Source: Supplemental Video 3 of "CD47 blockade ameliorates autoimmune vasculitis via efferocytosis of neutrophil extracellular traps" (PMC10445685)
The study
The authors study efferocytosis, the uptake of dead or dying cells by macrophages, and test what the surface protein CD47 does in it. They coculture human blood monocyte-derived macrophages (M1-activated with LPS and IFN-γ) with human neutrophils that are nonstimulated, apoptotic, or induced to form neutrophil extracellular traps (NETs), the NETs with or without control or anti-CD47 antibody.

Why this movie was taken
It is one of five time-lapse movies (Videos 2-6) of the neutrophil efferocytosis assay. The caption does not name the condition; from the order in the figure it is probably apoptotic neutrophils (staurosporine, 0.05 µM, 4 h), but this is not certain. Green: neutrophils labelled with CMFDA. Red: macrophages labelled with the membrane dye PKH26. Single panel, fluorescence. About 100,000 neutrophils were added to 20,000 macrophages per well. Images were taken every 7 min from the start of coculture; the printed clock runs from 0:00:00 to 1:03:00 (h:min:s). No scale bar is visible.

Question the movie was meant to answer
Are green neutrophils taken up by red macrophages during the first hour of coculture, and if so, when and how many?

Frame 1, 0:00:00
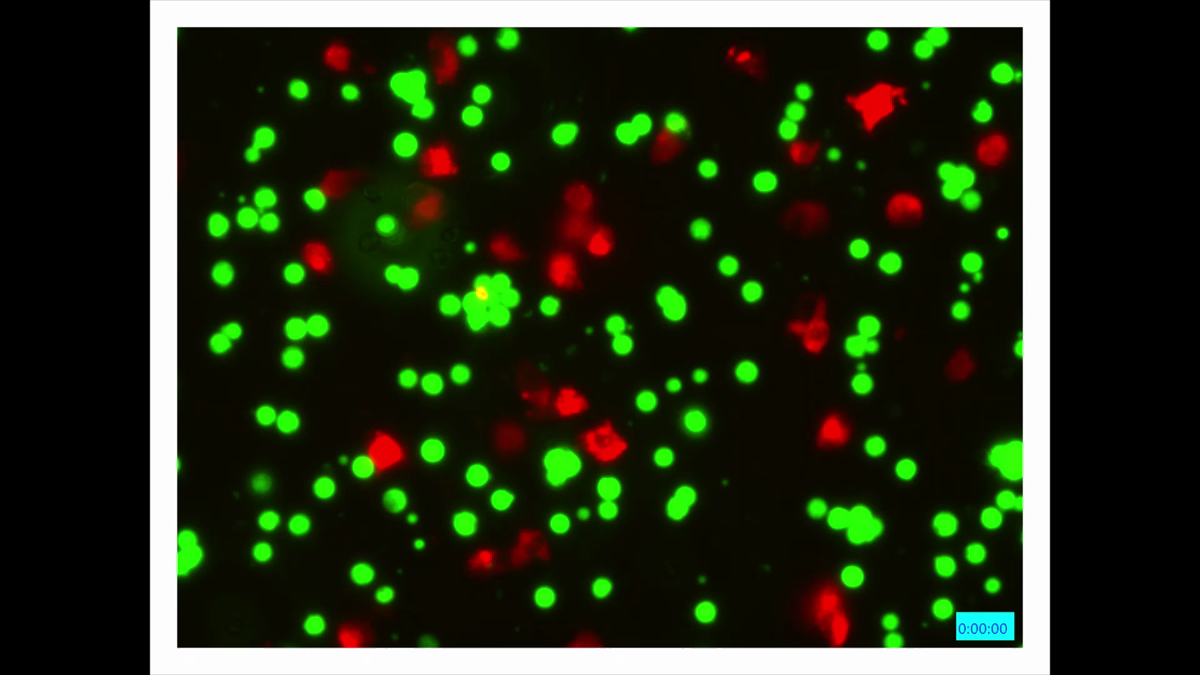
Efferocytosis, the clearance of dying cells by macrophages, is at its starting point here: prey and eaters share the well, but no uptake can yet be shown. From other work, apoptotic neutrophils expose phosphatidylserine, which macrophages bind directly or through bridging proteins; actin then drives a phagocytic cup around the corpse, which is sealed into a phagosome and digested. CD47 on the prey opposes this by engaging macrophage SIRPα, and the wider study tests that brake.

The neutrophils are mostly round, separate and evenly filled with CMFDA, so their membranes still hold cytosolic dye; no spread NET-like material stands out. Smaller labelled bodies among them are probably apoptotic fragments, which would fit the likely staurosporine condition without proving it. Several neutrophils already sit in clumps. The PKH26-labelled macrophages are fewer, and range from rounded to angular with short processes, as expected of adherent cells.

Most neutrophils lie free of macrophages, but a few touch one. One abuts a bright, angular macrophage, another abuts a dimmer macrophage at the far upper left, and a third lies at the end of an upper-central macrophage with PKH26 along part of its edge. All keep full round outlines, so this is contact, perhaps just chance settling. A PKH26-positive spot within one neutrophil clump is too small for a whole macrophage and may be a membrane fragment. In this single projected view, overlap alone cannot establish engulfment.

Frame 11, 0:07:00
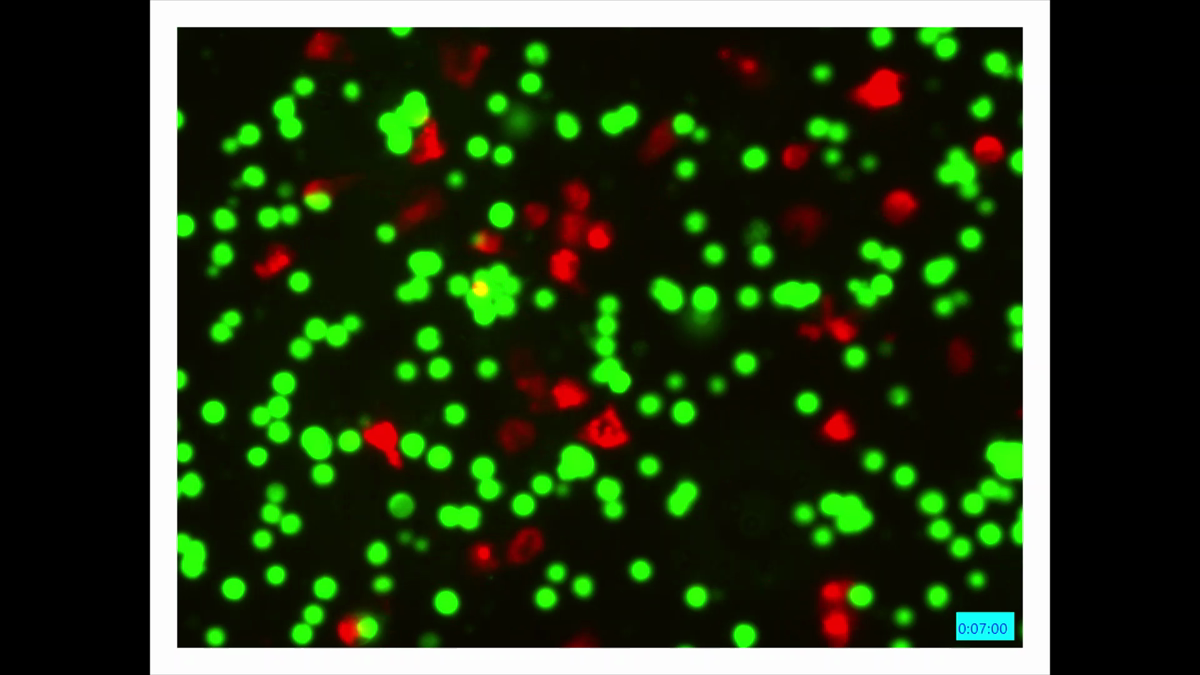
Macrophages and neutrophils are meeting more often, but the system is still in the contact and binding phase. About a third more neutrophils now lie in focus, most simply because they are still settling onto the macrophage layer, so some encounters are probably passive. The macrophages are also active: one lower-left cell has drawn out a tail-like process and a spiky one at the upper right has become compact, suggesting actin remodelling, though not necessarily towards prey.

CMFDA and PKH26 now overlap at the edge of a few macrophages, and one macrophage touches an enlarged neutrophil clump. The overlapping neutrophils mostly keep their outlines, so tethering, an early cup or one cell lying over another all remain possible. A small CMFDA-positive body at one macrophage could be a bound fragment.

The neutrophil that abutted the lower-left macrophage now appears separated, if it is the same cell, which favours chance contact. The PKH26-positive spot still overlaps its clump, but neither has moved much, so attachment cannot be told from chance overlap. No uptake is established at 7 min.

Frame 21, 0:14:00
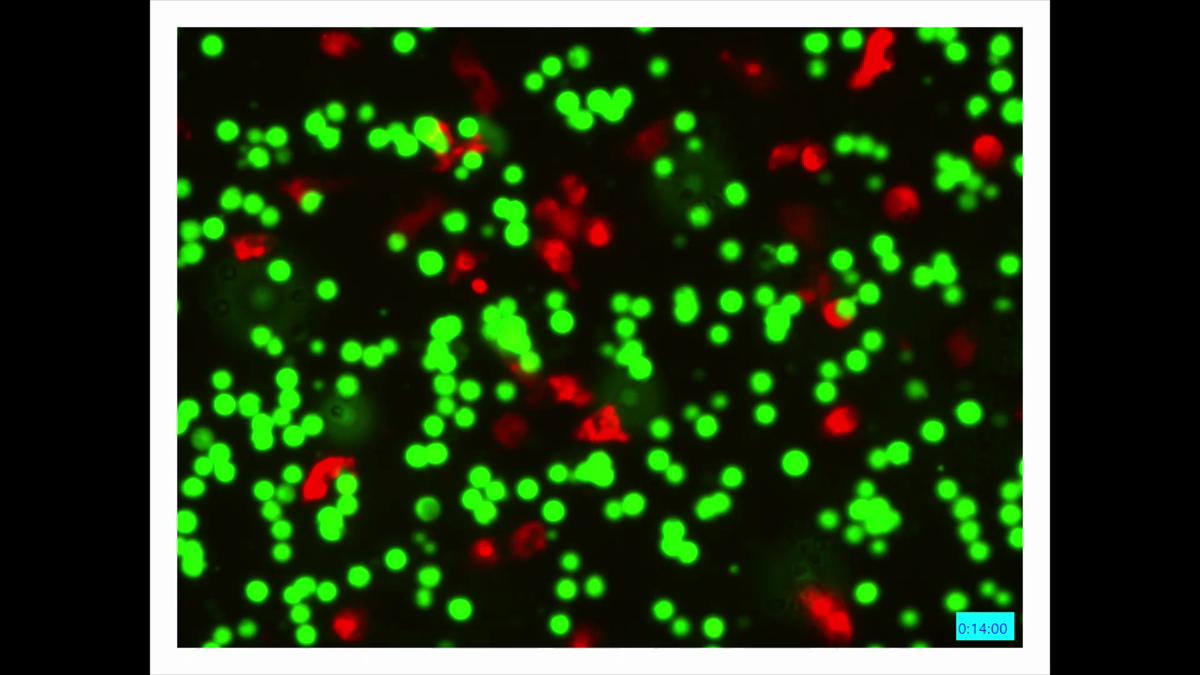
The macrophages are now crawling and reshaping around prey, and the first cup-like contact appears. The lower-left macrophage has moved and bent into a crescent whose concave side borders a neutrophil. Actin-driven cup formation would produce this shape, but so would turning while crawling. On the right, a macrophage has rounded up with a neutrophil overlapping its edge, and its PKH26 signal forms a thick crescent that thins where the neutrophil sits. This is the best candidate for early engulfment, although the neutrophil could still lie over the nucleus, which also excludes the dye. Near the upper-left clump, a macrophage has spread among several neutrophils.

Other contacts fail: the neutrophil overlapping the bottom-left macrophage is gone from its side, with no CMFDA evident inside, so that binding was probably weak. Many neutrophils have shifted while staying round, consistent with passive drift; the faint broad halos are probably out-of-focus cells still settling, not NETs.

The PKH26-positive spot stayed in place as its clump moved off, so it is probably separate debris stuck to the well rather than part of the clump. No uptake is proven at 14 min.

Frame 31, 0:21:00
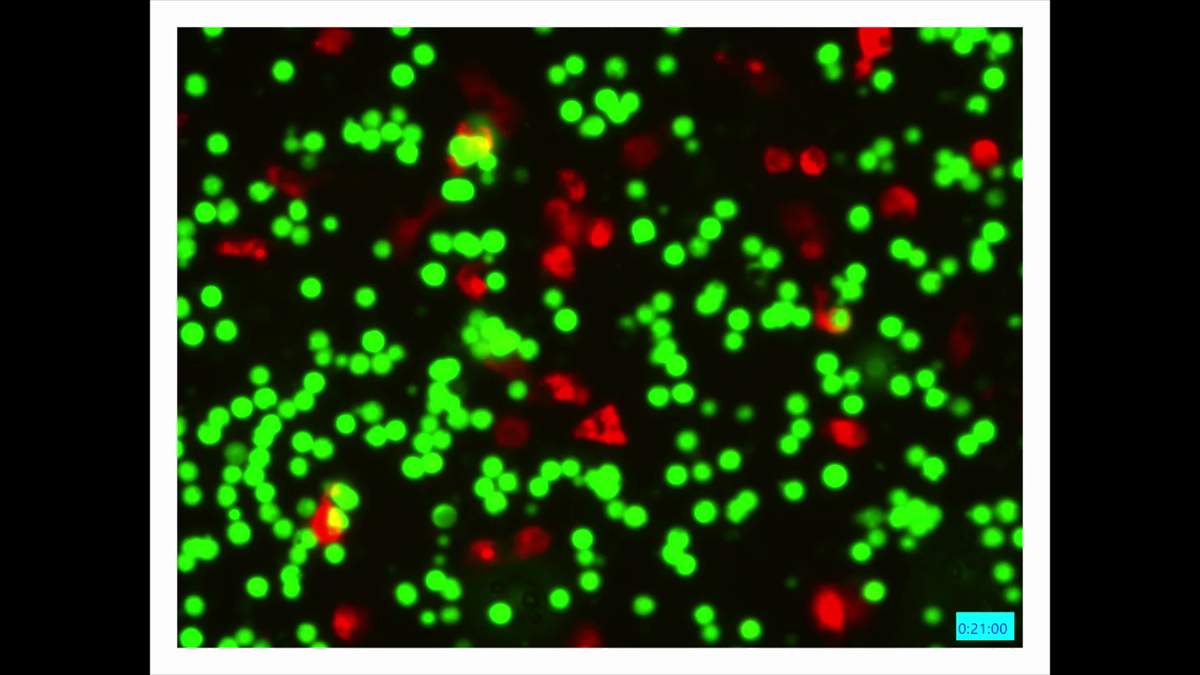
Some macrophages are now holding prey firmly and probably beginning to engulf it. On the right, the macrophage flagged at 14 min still has a neutrophil at the same spot while neighbouring neutrophils have shifted, and PKH26 signal now follows much of the neutrophil's edge. An actin-driven cup advancing around bound prey would do this, making it the strongest uptake candidate, although a sealed phagosome cannot be resolved.

The lower-left macrophage has gone from crescent to compact body, with one neutrophil overlapping its side and another at its tip. This supports cup formation over simple turning, though either neutrophil may still lie on top. The upper-left macrophage has drawn in around a few neutrophils as others separated from it, suggesting selective adhesion.

Engagement remains uneven: the far-left macrophage has lost its overlapping neutrophil, and most others carry no clear CMFDA. The dark spaces in the triangular macrophage are probably vacuoles or nucleus, since they lack CMFDA. Three macrophages are therefore likely engaged, with no completed uptake proven.

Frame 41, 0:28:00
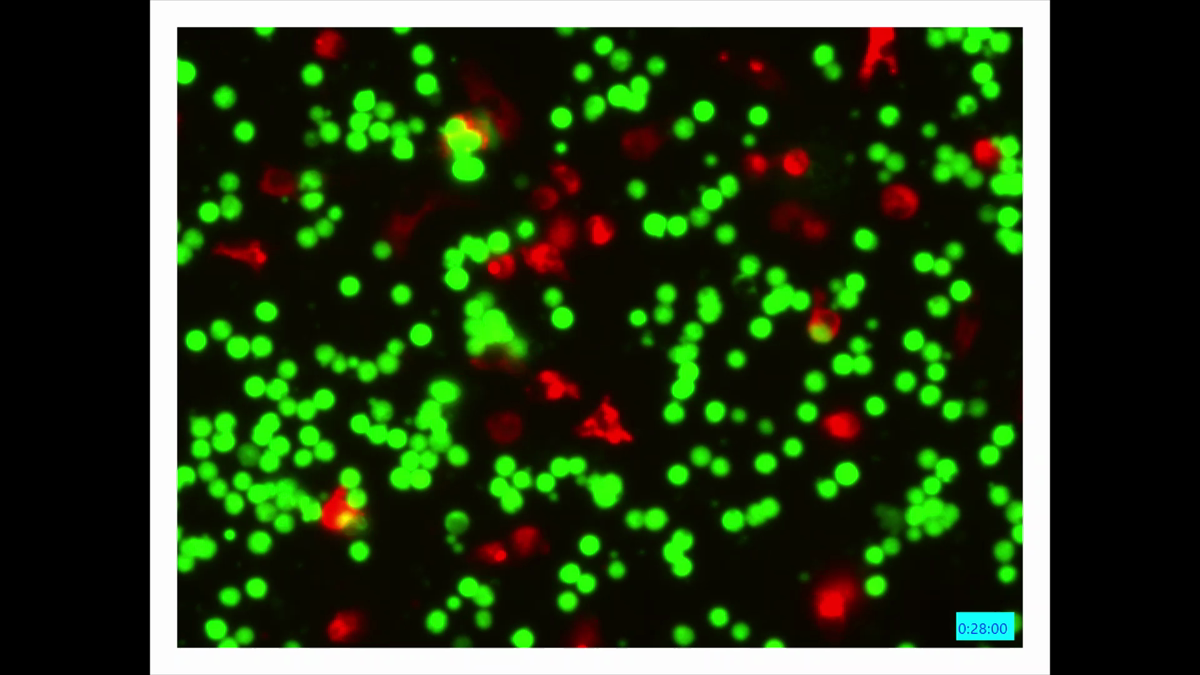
The right-hand macrophage has probably completed its first uptake, since its neutrophil now behaves as cargo. The macrophage has rounded up, and the neutrophil has shifted from its side to its lower end while staying within the PKH26 outline. A neutrophil merely resting on top would be less likely to do this. Its CMFDA is also dimmer, perhaps because the fluorescein-based dye weakens as a phagosome acidifies, although a change in focus or leakage could do the same. Sealing itself remains unresolved.

The lower-left macrophage retains a smaller, dimmer CMFDA patch at its side, consistent with ongoing engulfment, while neighbouring neutrophils only touch it. The upper-left macrophage now curves around several neutrophils, and a neutrophil pair has come to lie against this group, so one eater may be gathering several prey.

Elsewhere, the top-right and triangular macrophages extend processes without CMFDA inside: they are motile but have not captured prey. Uptake is therefore limited to one probable event and two candidates.

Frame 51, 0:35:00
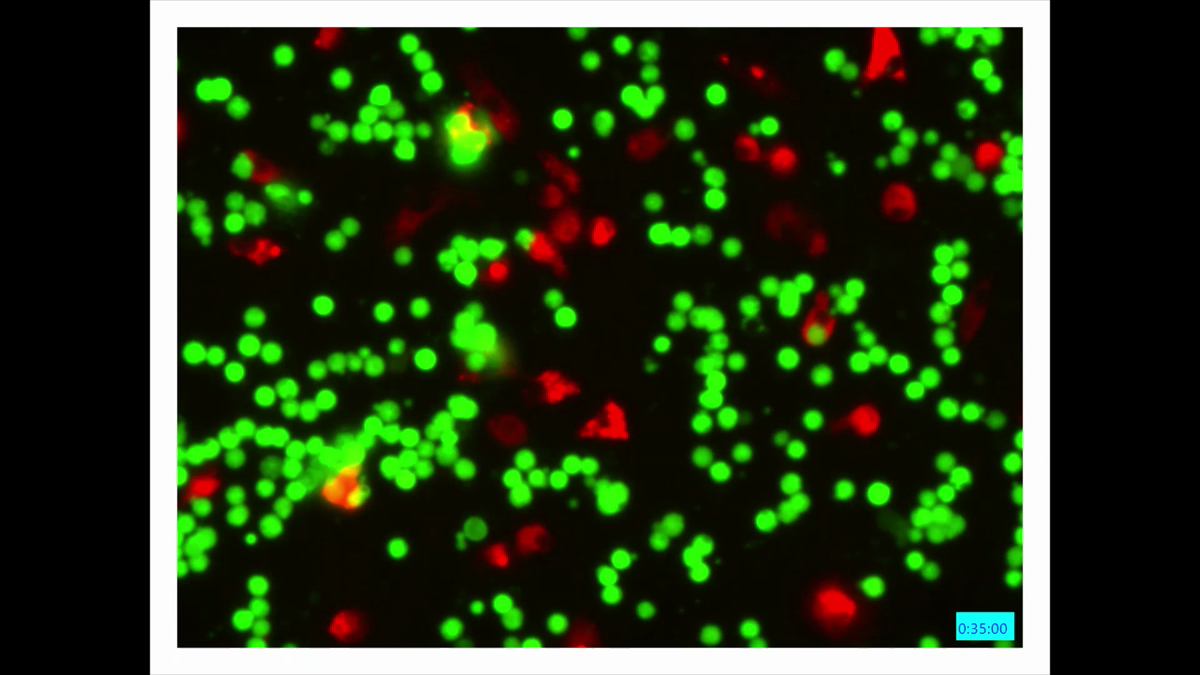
Neutrophils are gathering around the lower-left macrophage, but gathering is not yet uptake. CMFDA now overlaps much of its compact body only as a blurred veil, continuous with the hazy mass of neutrophils packed against it, so cells stacked above or below it probably explain the mixed signal. A sharper, two-lobed CMFDA body, perhaps a breaking neutrophil, sits at its side, partly beyond the PKH26 outline, so it may be bound or half engulfed. Sticky debris, drift or pulling by the macrophage could gather the prey; active swarming would be unexpected if they are apoptotic. The haze could also include leaked dye or NET-like material.

The right-hand macrophage has elongated while its dim neutrophil stays at its lower end, supporting retained cargo and probable uptake, but dimming beyond that of free neutrophils is not clear. The upper-left macrophage's neutrophil pair has merged into its cluster. Its PKH26 signal now borders one neutrophil on most sides and arches round others, consistent with engulfment in progress.

The far upper-left macrophage now holds a neutrophil in a notch, with a PKH26-positive arm beside it, a possible early cup. Elsewhere, a macrophage right of centre has moved, trailing a tail, without visible prey, so motility alone does not ensure capture. Probable uptake still involves one macrophage, with the others as candidates.

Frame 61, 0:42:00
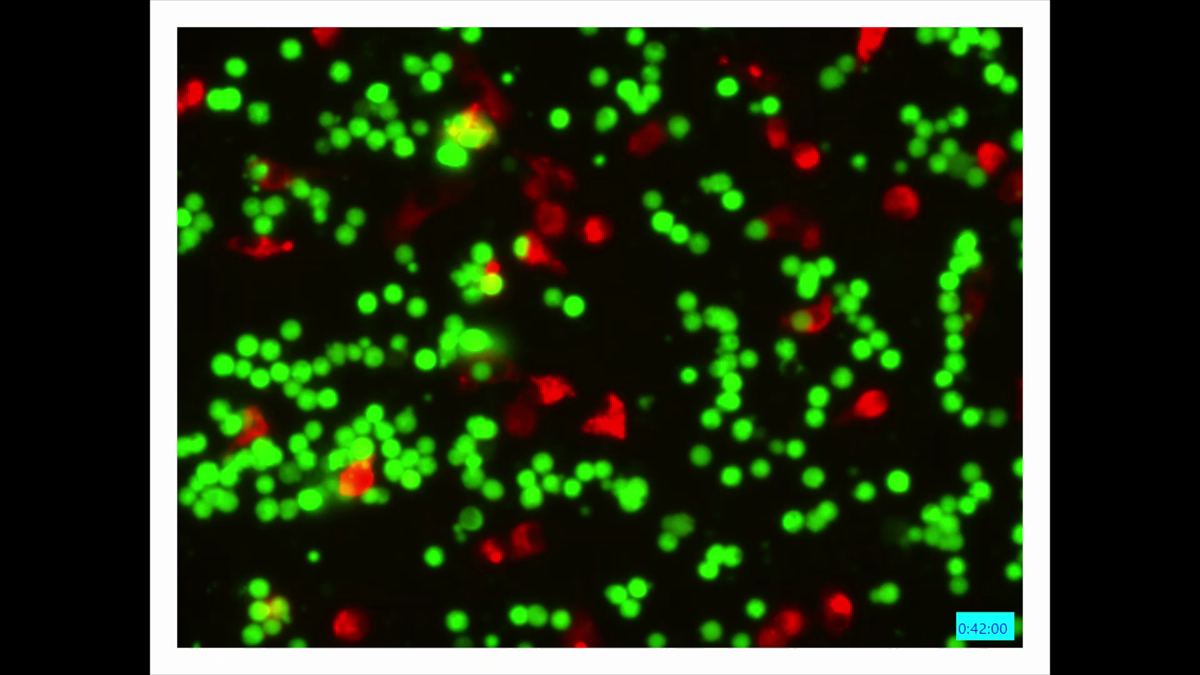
Efferocytosis is advancing unevenly: the right-hand macrophage keeps its prey, while new contacts form elsewhere. That macrophage has turned and its dim neutrophil has swung with it, from the lower end to the left end, still within the PKH26 outline. This is the strongest evidence yet for internalised cargo. Its CMFDA has fallen by about a quarter since 35 min, against about a tenth in stationary free neutrophils, which would fit early phagosome acidification but does not show digestion.

The lower-left macrophage still has no clearly enclosed prey. The veil over its body has mostly cleared, and a two-lobed CMFDA body, probably the one at its side before, now lies just outside the PKH26 outline, so it may be tethered rather than internalised.

The upper-left macrophage overlaps its neutrophils more broadly, consistent with continued engulfment. At the far upper left, the neutrophil in the macrophage's notch is smaller and now surrounded by several small CMFDA bodies, as if it were breaking up by apoptotic blebbing while PKH26 curves round part of it. The central macrophage overlaps part of a neutrophil that looks flattened against it, suggesting tethering or an early cup. Close by, another neutrophil coincides with PKH26 signal beside the small, long-lived PKH26 spot, without clear enclosure. One uptake is well supported; the others remain candidates.

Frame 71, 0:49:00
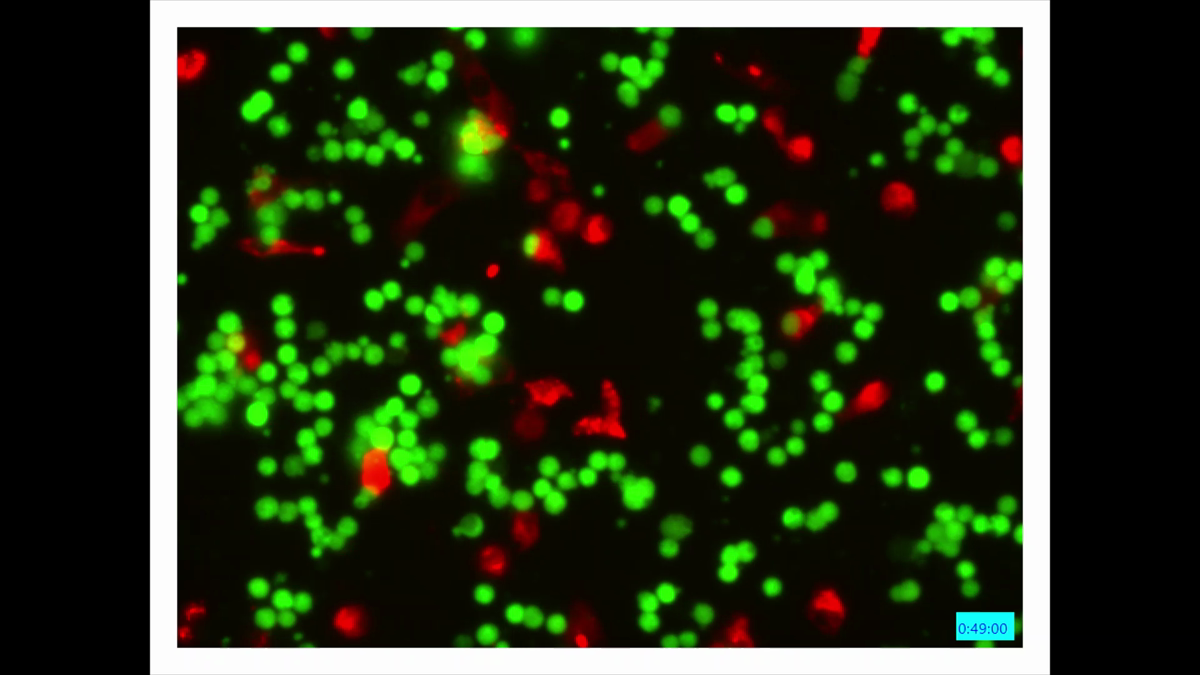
Macrophages that have a firm grip keep their prey, while weaker contacts break. The right-hand macrophage has become more compact and still carries its dim neutrophil at its left end, supporting internalised cargo; its CMFDA fell by a further sixth or so while stationary free neutrophils barely changed, but digestion is not evident. At the far upper left, the neutrophil and its cluster of small bodies have stayed with the macrophage as it shifted, and PKH26 now surrounds more of the neutrophil. It is also dimmer, so uptake of a blebbing corpse is likely, though defocus could contribute and the small bodies lie at the outline's edge.

One central macrophage still holds its neutrophil against the same edge, favouring tethering or a cup over chance overlap. The lower-left macrophage has elongated and shifted with a neutrophil at its upper end and a two-lobed CMFDA body at its lower tip, consistent with adhesion but not ingestion.

At the other central contact I noted at 42 min, the neutrophils and the diffuse PKH26 signal have moved off, leaving only the small PKH26 spot present since the start, so much of that overlap was probably incidental. The bottom-left group has also lost its PKH26 overlap. The large clump at far left has shifted, apparently with its macrophage, faster than typical crawling, so passive drift probably contributes.

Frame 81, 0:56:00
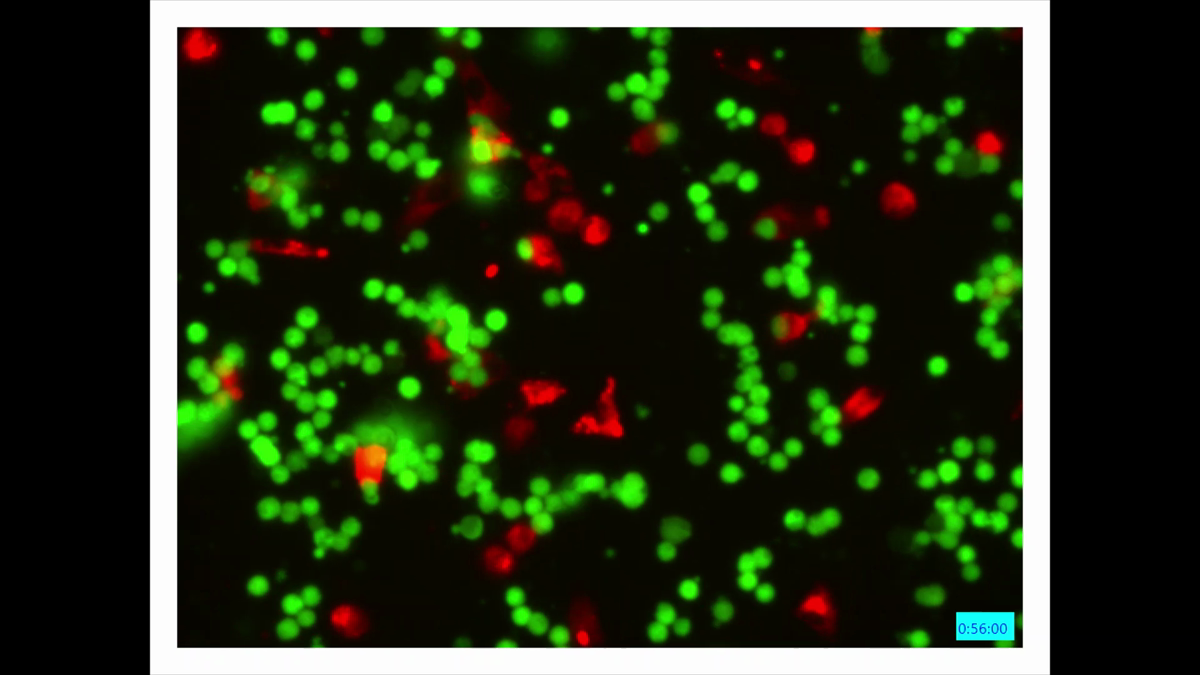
Firm contacts are persisting, but the lower-left macrophage still cannot be said to have engulfed its prey. The sharp neutrophil at its upper end has been replaced by a dim, blurred CMFDA overlap in the broadened top of the cell, continuous with haze above it. A cup advancing around the neutrophil could do this, but so could stacked, out-of-focus neutrophils, because PKH26 shows no compartment there. At its lower tip, PKH26 forms a shallow notch against the two-lobed CMFDA body, a second cup-like contact. The haze, like the blurred far-left clump, is probably neutrophils lifted out of focus rather than new NETs.

The right-hand macrophage keeps its cargo, which is now about half as bright as at 35 min, while stationary free neutrophils lost roughly a fifth. Faster loss inside the macrophage would fit acidification or dye breakdown, though neither is reported directly. At the far upper left, the neutrophil and its small fragments stay with the macrophage while neighbours shift, supporting firm binding or uptake over chance overlap. The upper-left macrophage still borders one bright neutrophil closely, and the central one holds its prey at the same edge, perhaps in a stalled cup.

A neutrophil now overlaps the end of an upper-central macrophage, a new candidate. The spindle-shaped macrophage has lost its contact. CMFDA persists in the probable cargo, so digestion remains unproven.

